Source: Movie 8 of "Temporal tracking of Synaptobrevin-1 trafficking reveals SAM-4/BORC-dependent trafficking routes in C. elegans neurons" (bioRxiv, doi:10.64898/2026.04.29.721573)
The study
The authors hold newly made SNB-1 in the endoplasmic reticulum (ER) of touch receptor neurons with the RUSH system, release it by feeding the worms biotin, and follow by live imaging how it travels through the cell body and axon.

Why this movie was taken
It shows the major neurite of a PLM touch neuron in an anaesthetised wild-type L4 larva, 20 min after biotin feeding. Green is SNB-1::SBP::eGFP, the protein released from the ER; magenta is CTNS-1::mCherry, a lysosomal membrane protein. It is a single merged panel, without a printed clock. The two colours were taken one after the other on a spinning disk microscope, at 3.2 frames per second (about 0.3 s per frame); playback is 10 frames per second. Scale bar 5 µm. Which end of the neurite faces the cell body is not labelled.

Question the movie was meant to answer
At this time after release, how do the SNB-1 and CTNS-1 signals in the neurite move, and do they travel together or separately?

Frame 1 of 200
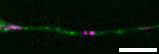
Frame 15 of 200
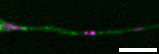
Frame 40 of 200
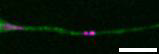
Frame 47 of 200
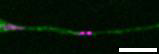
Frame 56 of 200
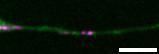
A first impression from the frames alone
Large CTNS-1 bodies stop or turn back at the taper, while a small CTNS-1 carrier gets through. Frames show the elongated CTNS-1 compartment ending at nearly the same point of the taper from the start to about frame 104. A bright CTNS-1 body comes out (frames 56-65), reaches this zone, tilts and returns (69-81). Later a faint, small CTNS-1 signal appears beyond the tip and proceeds along the neurite (86-101). SNB-1 spots pass the zone repeatedly. Inference: the neck may gate lysosomal entry by size, motor engagement or a sorting zone, with larger organelles probing and failing. The cell-body identity of the thick end is probable, not shown, and there is one body.

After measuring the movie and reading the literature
Lysosome bodies waver at a neurite's entrance
In one worm touch neuron, both bright lysosome-marked bodies seen at the point where the cell body narrows into the neurite drew back, while one very faint lysosome-marked spot went a few micrometres out; with so few events in one animal, nothing shows that size decides which passes.

Limits first. The claim that the taper sorts lysosomes by size needs organelle sizes, many approaches per animal and motor or BORC mutants at the taper. None of these is available here, and the counts are tiny: in one neurite over 62 s, 2 of 2 bright CTNS-1 bodies at the taper drew back and one dim signal went out.

What is seen. At the left of Movie 8 the cell narrows over about 2.5 µm to a neurite of near diffraction-limited width. A CTNS-1 compartment fills this taper, its tip fixed within a pixel for frames 1-52 and 77-106, just where the width bottoms out. A brighter body enters at frame 52, advances at about 0.55 µm/s onto the resident body, is furthest at frame 67, tilts and draws back about 0.8 µm by frame 75, then fades. Its return to the cell body is only partly seen; the hillock ends dimmer than it began, so focus may have changed. At frames 106-109 the resident tip body itself snaps back about 1.3 µm with total signal unchanged and does not come out again, which the reader missed. A dim CTNS-1 signal leaves the tip at frame 86, moves at about 1 µm/s mostly without green, and reaches a parked CTNS-1 body by about frame 99. It is faint, though its line score is the highest of 187. SNB-1 runs outward, which with the paper's 82% anterograde figure supports the thick end being the cell body.

What speaks against a gate. Two bodies with CTNS-1 content similar to the hillock bodies sit in the thin neurite, by an unseen route. In Movie 9 the hillock compartment also moves in and out, but at least two dimmer CTNS-1 signals stop or turn back inside the neurite, so reversal is not special to the taper. The other four movies cannot test it.

Background. The same laboratory showed that CTNS-1 compartments in PLM stay mostly in the cell body and first 25 µm, move mainly retrogradely and need UNC-104 to leave. Hillock exclusion and selective lysosome entry are known in mammalian neurons; lysosome size has been tied to axonal entry (abstract only). Fig 2A probably plots the small carrier but reduces the hillock to a dark edge.

Verdict. Real events, ordinary explanation: lysosomal bodies moving back and forth at the hillock of this neuron, with one dim escape. The cause is untested.

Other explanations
1. Size or calibre gate (about 15%). For: calibre minimum coincides with the tip; 0 of 2 bright bodies cross, 1 dim one does. Against: 2 bright bodies parked at x=85-93 in the thin neurite have peaks 130-214 and 2.2-2.8k summed signal each, similar to the 2.7k resident tip and the roughly 3k the incoming body adds; their route is unseen and they are shorter (3-5 px versus 8-14 px). A moderate body travels x~145 to 65 past these two. Sizes are near the diffraction limit; brightness is not size.
2. Crowding: the incoming body is blocked by the resident body at the tip (about 10%). For: it stops on top of the resident. Against: the resident later retracts with no visible push.
3. Focus or apparent motion (about 5%). For: summed signal falls after f76. Against: centroid returns at f67-75 while signal is high; the f106-109 retraction conserves signal.
Separate question, dim carrier is noise, compression block or bleed-through (about 10%): against it are the line score and mostly absent green; for it are the low amplitude and the points listed under observation.

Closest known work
Nearest, opened (passages): PMC11081264, same neuron and marker (CTNS-1::mCherry, PLM); compartments largely restricted to cell body and proximal 25 µm, mostly retrograde, UNC-104-dependent exit; those without SNG-1 often smaller. Left as new: only a single-neurite view of two bright bodies drawing back at the taper, not described in the passages read.
PMC4814528 (opened, passages): review of the pre-axonal exclusion zone in the axon hillock, motor- and microtubule-dependent sorting; mammalian somatodendritic organelles, and it lists lysosomes as largely non-polarized.
PMC13734103 (opened, passages): axon initial segment restricts KIF1A-driven degradative lysosomes but admits less degradative ones, rat neurons; selective entry, but not by size.
PMC8302662 (abstract opening only): ER-lysosome contacts at a pre-axonal region; enlarged, less motile lysosomes build up in the soma when ER tubules are disrupted. Closest to the size idea.
PMC7478246 (abstract opening only): BORC and lysosome transport into mammalian axons.

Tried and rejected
Tip advance at f64-69 as penetration: mostly a brightness effect at low threshold. Size gate as a conclusion: 2 equally bright bodies lie beyond the taper, and in Movie 9 at least 2 CTNS-1 signals stop or reverse in the thin neurite. Bleed-through for the f86-101 carrier: unlikely, green near zero in most frames (not all). The faint red line at f62-85, x 95-160 follows a green spot and could be bleed-through. A second faint outgoing red signal (f175-200, x~26-50; line scores 12-13, just above the 95th percentile) is too weak to count. Movies 2, 3, 15, 17 as controls: no taper attempts in view. Searches for the worm 'organelle gatekeeper' UNC-16 work, recalled from memory, did not return that paper, so it is not used.

